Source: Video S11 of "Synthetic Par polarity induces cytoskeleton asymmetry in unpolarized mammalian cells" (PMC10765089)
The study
The authors use designed two-component protein arrays to gather a chosen protein into a patch (cap) on the surface of cultured mammalian cells that are normally unpolarized, and test what each protein does during division.

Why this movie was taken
It is one of a set in which different proteins are placed in the cap; here it is mInsc (Inscuteable), a protein known to be needed for spindle orientation. The cells are mouse NIH/3T3 fibroblasts stably expressing GFP-mInsc, a membrane-spanning anti-GFP nanobody construct and the microtubule marker Jupiter-iRFP670. Arrays were assembled from outside with B(c)-GFP and A(d); cells were then held in mitosis with nocodazole, released and filmed live by spinning disk confocal microscopy at 37°C. Single panel, probably a maximum projection. The black-red-white colour appears to show GFP intensity (arrays and GFP-mInsc); no separate microtubule channel is evident in the frames seen. White lines appear to be drawn cell outlines. The printed clock runs from 00:00 to 19:24, apparently min:s. Scale bar length not stated.

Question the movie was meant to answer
How does a cell carrying a GFP-mInsc cap divide relative to the cap, and where does the cap signal go?

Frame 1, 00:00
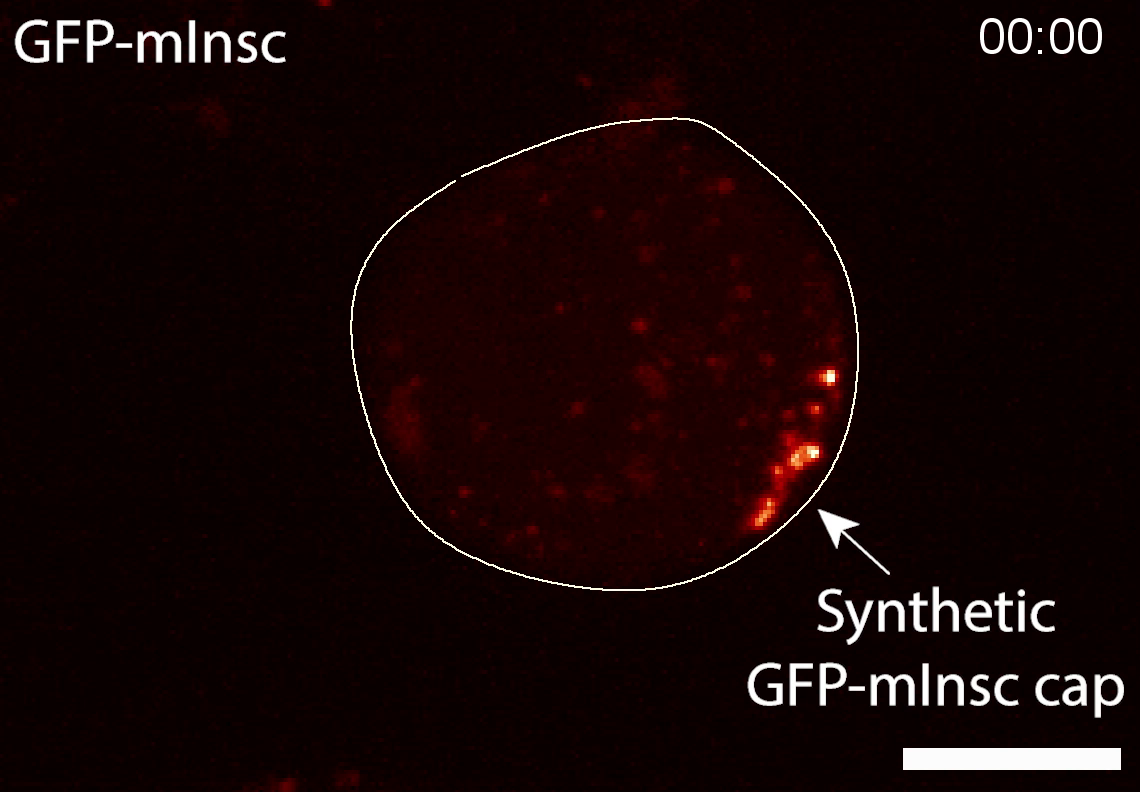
This mouse fibroblast is in mitosis, a stage when it normally has no polarity axis, and it has been given an artificial one. Outside the cell, B(c)-GFP and A(d) assemble into an array that clusters a membrane-spanning construct. In the published version of this assay the construct carries an anti-GFP nanobody on each side of the membrane, so it also gathers the GFP-tagged protein inside, and the clusters resist endocytosis and coalesce into one cap when the cell rounds up [PMC7617542].

In other systems, Inscuteable links polarity proteins such as Par3 to LGN. LGN, anchored to the membrane through Gαi, can also bind NuMA, which recruits dynein to pull on astral microtubules and turn the spindle. Inscuteable and NuMA compete for LGN [PMC3438535], and NuMA cannot dissociate stable Insc:LGN tetramers [PMC5844954], so it is not obvious that an mInsc patch alone will produce pulling. The experiment tests whether the patch can orient division along its own axis and send its signal to one daughter.

At time zero the cell is rounded and undivided, with no furrow in its outline. The GFP signal is concentrated in a broken row of clusters along one sector of the cortex, so the cell is already polarized for this protein. Weaker puncta elsewhere, denser in the cap-bearing half, are probably small arrays or GFP-mInsc on internal membranes. GFP labels both array and mInsc, so it cannot separate them. Without a visible spindle or a stated time since nocodazole release, the mitotic stage and spindle orientation remain unknown.

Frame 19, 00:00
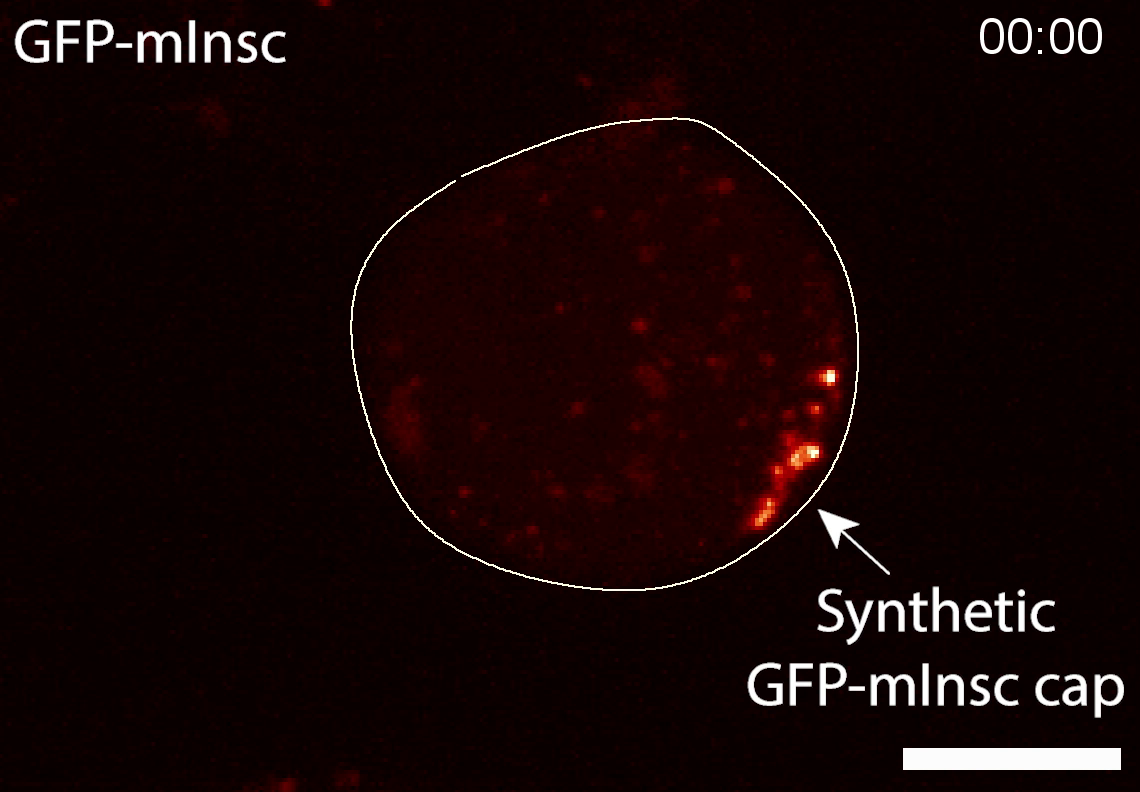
The cell is still at time zero: the clock has not advanced and the GFP clusters are unchanged, so this is the same moment held on screen. It says nothing about how stable the cap is, because a real array could be drifting or exchanging GFP-mInsc without showing it here.

The starting asymmetry is strong but not absolute. Besides the bright cap, the cell has a weaker, more diffuse GFP patch near the opposite cortex, which could be GFP-mInsc on membranes or a small array out of focus. Both should be followed, since the test is whether the cap, and not just any GFP signal, ends up in one daughter.

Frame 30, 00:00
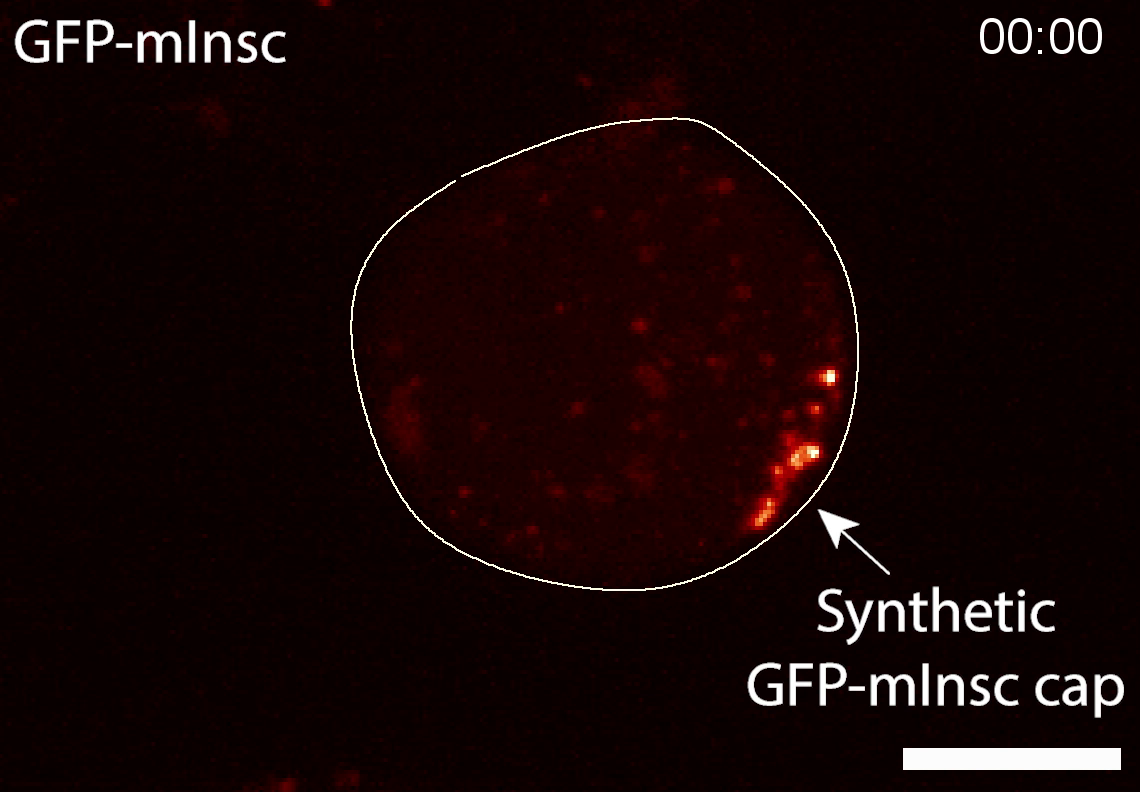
The cell has not moved on in biological time: the clock still reads 00:00, and the cap, the scattered puncta and the weaker patch near the opposite cortex are identical, so this is the same held image. It adds no evidence about whether the cap is stable, whether GFP-mInsc is exchanging there, or whether the spindle is turning.

What remains is the starting condition against which division will be read: one rounded cell with a single dominant GFP-mInsc sector. If the cap captures a spindle pole, the furrow should later form across the cap's axis and leave the cap in one daughter. If the cap has no influence, the furrow could fall at any angle to it, including through it. A single cell could match the first outcome by chance, so this movie can illustrate orientation but cannot prove it.

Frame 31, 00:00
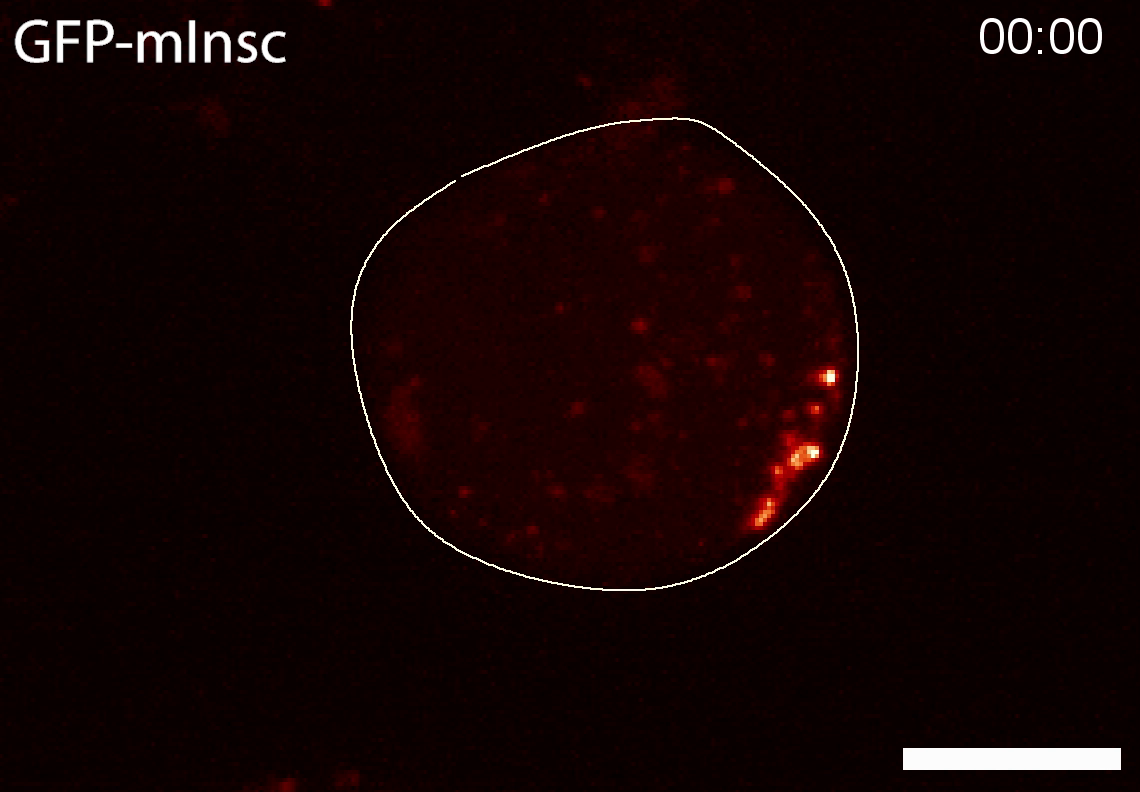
The cell is still at its starting moment: the clock reads 00:00 and the GFP clusters keep the same positions and brightness. Only the authors' arrow and label have gone, so nothing can be concluded yet about cap stability, GFP-mInsc exchange or spindle movement.

The label had confirmed that the authors count the bright cortical row, and not the weaker patch near the opposite cortex, as the synthetic GFP-mInsc cap. That cap is a string of separate clusters with dimmer gaps, so any pulling sites it recruits would probably be spread along an arc of cortex instead of sitting at one point. The row also lies slightly inside the drawn outline. This more likely reflects how the outline was traced than arrays taken into the cell, although internalization cannot be excluded from a single time point.

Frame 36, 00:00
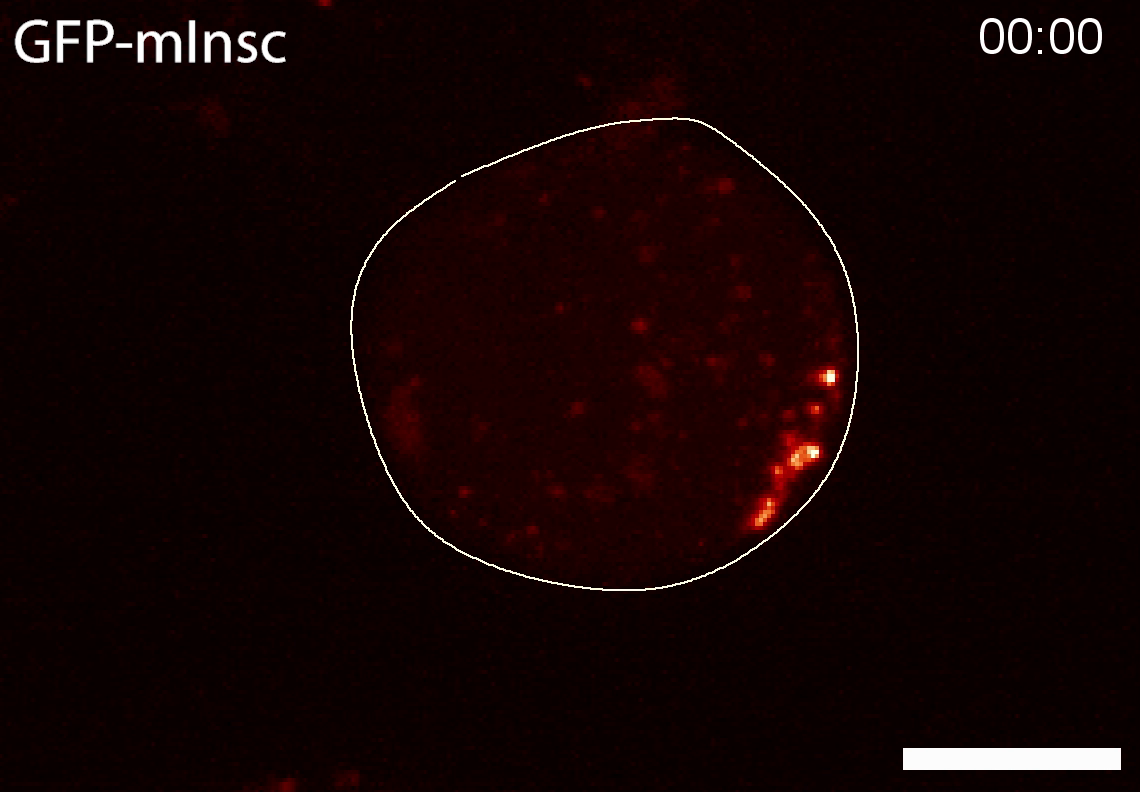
The cell is still held at its starting moment: the clock reads 00:00, and the cap clusters, the scattered puncta and the weaker patch near the opposite cortex are unchanged. No biological time has passed, so this shows neither a stable cap nor a stationary spindle. The rounded, unfurrowed cell with one dominant GFP-mInsc sector remains the baseline, and the first evidence about cap behaviour or division axis can come only once the clock advances.

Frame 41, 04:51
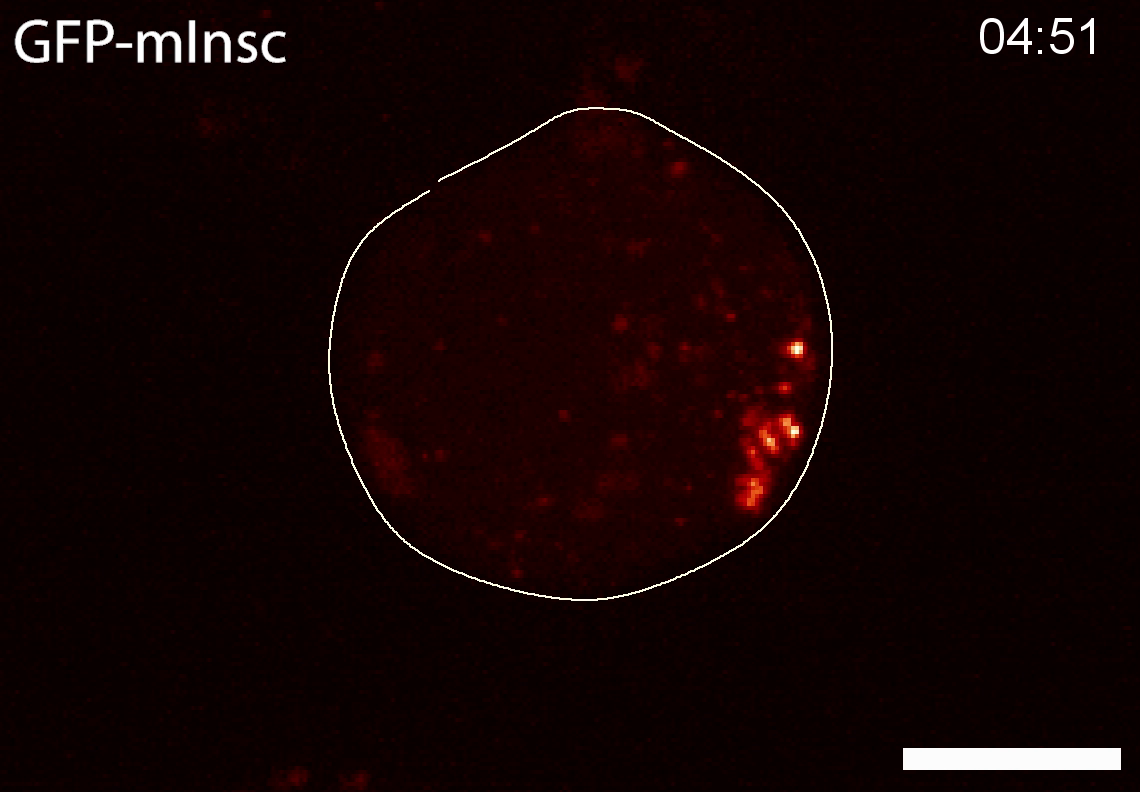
The cap is holding together as the mitotic cell moves. Over almost five minutes, the GFP clusters keep their order and the row keeps its overall length, as expected if the extracellular array resists the lateral mixing and turnover that would disperse free membrane proteins. The middle cluster now resolves into two and the lowest looks broader, so the patch may be loosening slightly or tilting partly face-on. Shared GFP still leaves mInsc exchange untested.

The cap, the weaker patch near the opposite cortex and a punctum near the upper cortex have all turned the same way about the cell centre, each by about 8 degrees, while the cell shifted sideways. This suggests the rounded, loosely attached cell rolled as a unit, not that the cap travelled through its cortex. Such rolling need not change the spindle's angle to the cap.

There is no furrow. One shoulder is flat, but it was nearly as flat at 00:00 and the outline is convex all round. Division orientation remains undecided.

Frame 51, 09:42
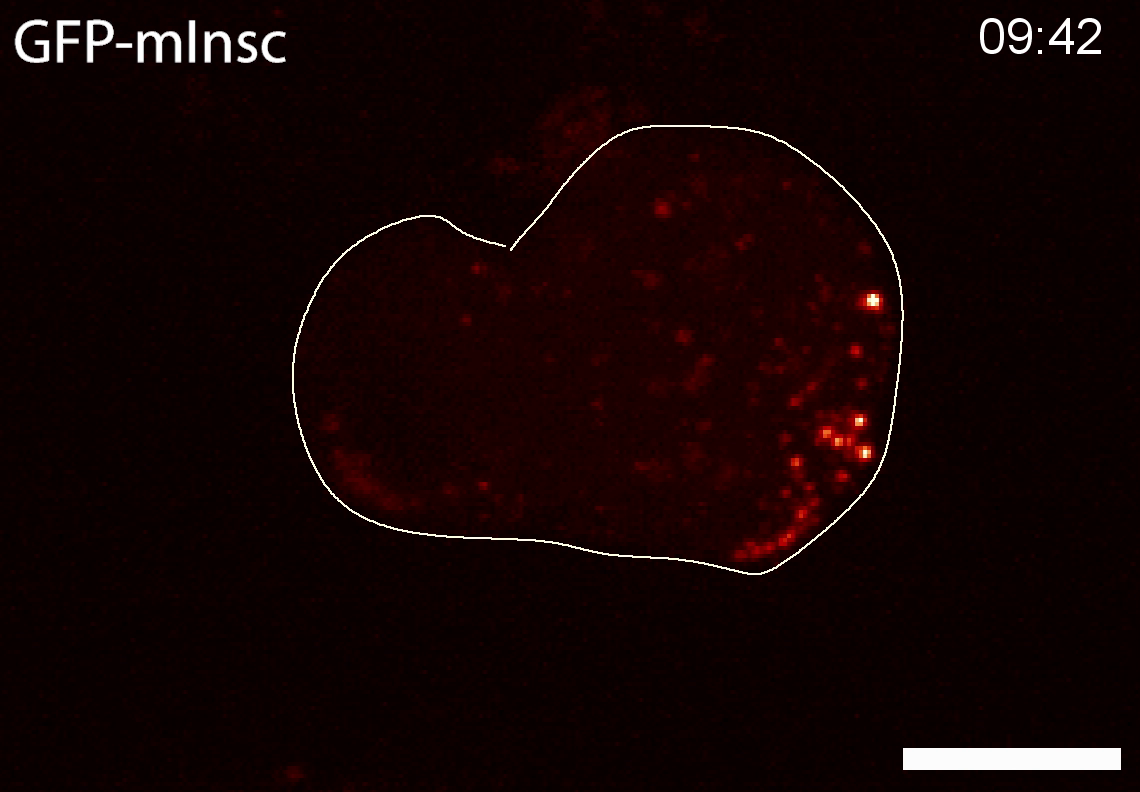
The cell has left its rounded mitotic state and begun cytokinesis, so anaphase has presumably started. It has elongated, and a deep furrow cuts in from one side while the opposite cortex is only slightly concave. In HeLa cells, the furrow lags where substrate adhesions resist it, chiefly at the attached underside [PMC4949487]; uneven attachment or a tilted division could give the lopsided furrow here, but adhesion is not reported. The furrow forms at the shoulder that was flat in the rounded cell, though the flatness was there from 00:00 and need not have been its first sign.

The furrow forms across the cap's axis, leaving the cap near the far pole of one prospective daughter, about 25 degrees off the cell's new long axis. That fits capture of one spindle pole by the mInsc patch, but chance alignment remains possible. The weaker patch lies in the other half.

The cap has nearly doubled in length. Its lowest cluster has opened into a chain of puncta along the cortex, and the gap above the middle clusters has widened by about half, so separate arrays are being spread along the whole row, probably by polar stretching or cortical flow. The cap-bearing half looks larger, but tilt and incomplete furrowing could exaggerate this.

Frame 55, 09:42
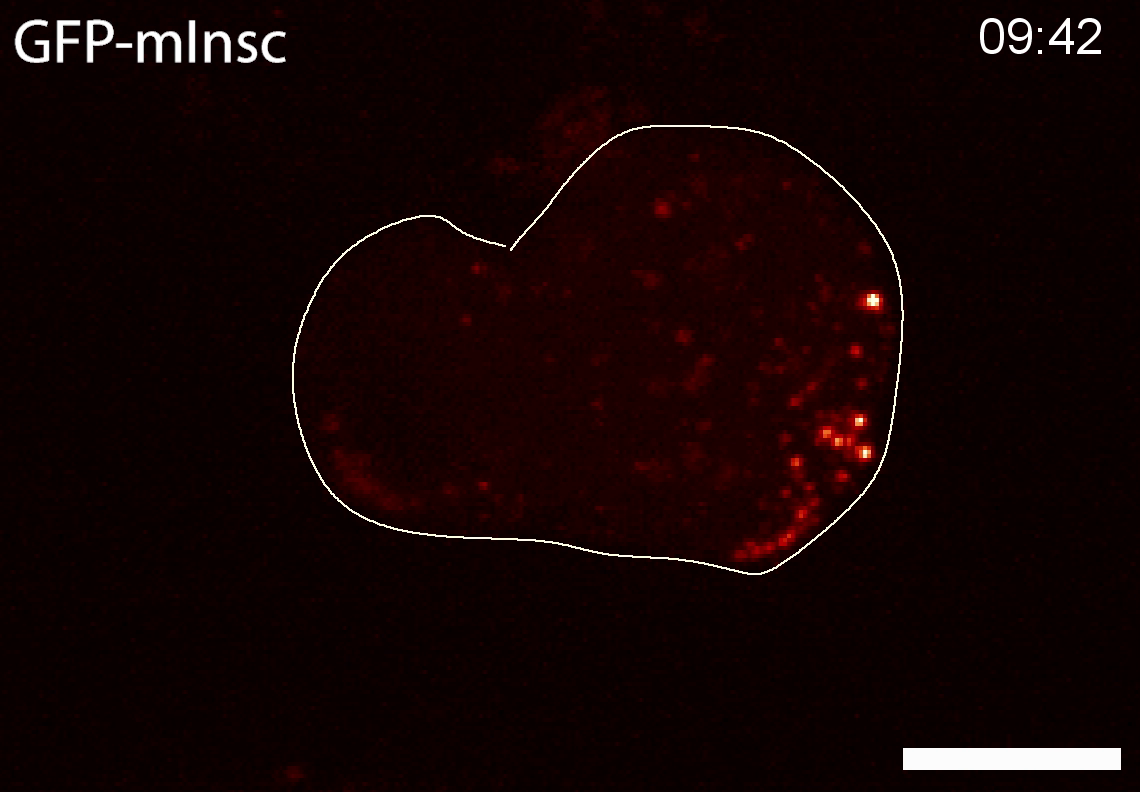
The cell is still at the same moment of cytokinesis: the clock stays at 09:42, and the one-sided furrow, the cap and the weaker patch in the other half are unchanged. The stillness therefore says nothing about whether the furrow has paused or the cap is stable.

The cell's dim GFP puncta are also unevenly shared, about twice as dense in the cap-bearing half, several of them just inward of the cap. A weaker bias of this kind was already present in the rounded cell, so cytokinesis inherits it and does not create it. The puncta could be small arrays on the upper or lower surface, seen through the cell if this is a projection, or GFP-mInsc on vesicles. Internalized arrays are less likely, since these clusters are reported to resist endocytosis [PMC7617542]. If most stay on that side, the future daughter would inherit more than the cortical row itself.

The cap's angle to the division axis is still provisional, because the barely indented opposite cortex does not yet fix the division plane.

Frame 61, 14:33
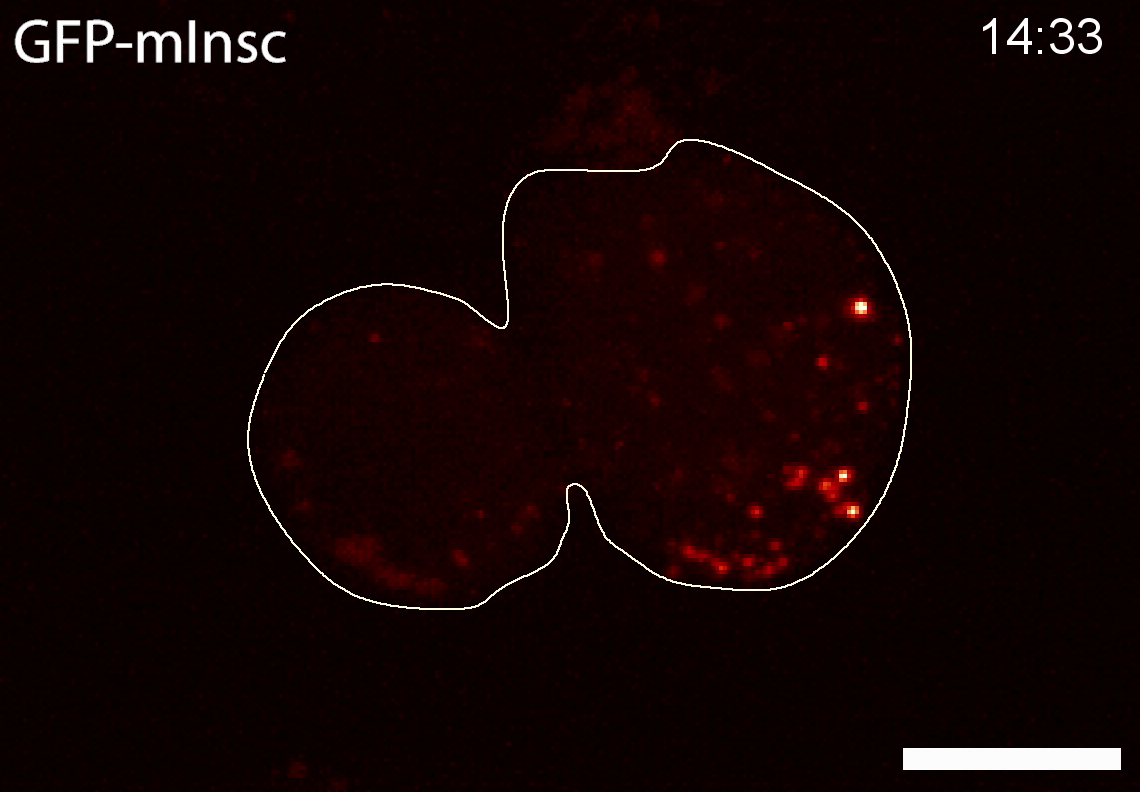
The cell is completing furrow ingression from both sides, so the contractile ring is probably working around the whole equator. The cortex that was barely indented at 09:42 is now a deep cleft, and the neck has narrowed to roughly 60% of its earlier width. The GFP-mInsc cap lies wholly in one daughter and the weaker patch in the other. The neck is still broad, so the daughters are not yet separated.

The cap is spreading unevenly: its uppermost cluster barely moves, while the middle clusters and lower chain shift along the cortex, the chain toward the new cleft. The sister's weaker patch behaves like a mirror image: it has drawn out into a curved band along its own cortex, about half as long again as at 04:51, and has shifted toward the same cleft. Spreading in both daughters favours cortical flow toward the furrow, or stretching of the cortex, over something particular to the cap, although daughter rounding could contribute.

With the division plane now clearer, the cap's centre sits perhaps 30–40 degrees off-axis, so alignment is only approximate. The cap-bearing daughter has about 1.8 times the projected area of its sister. Unequal division is possible, but tilt, flattening or the traced outline could exaggerate it.

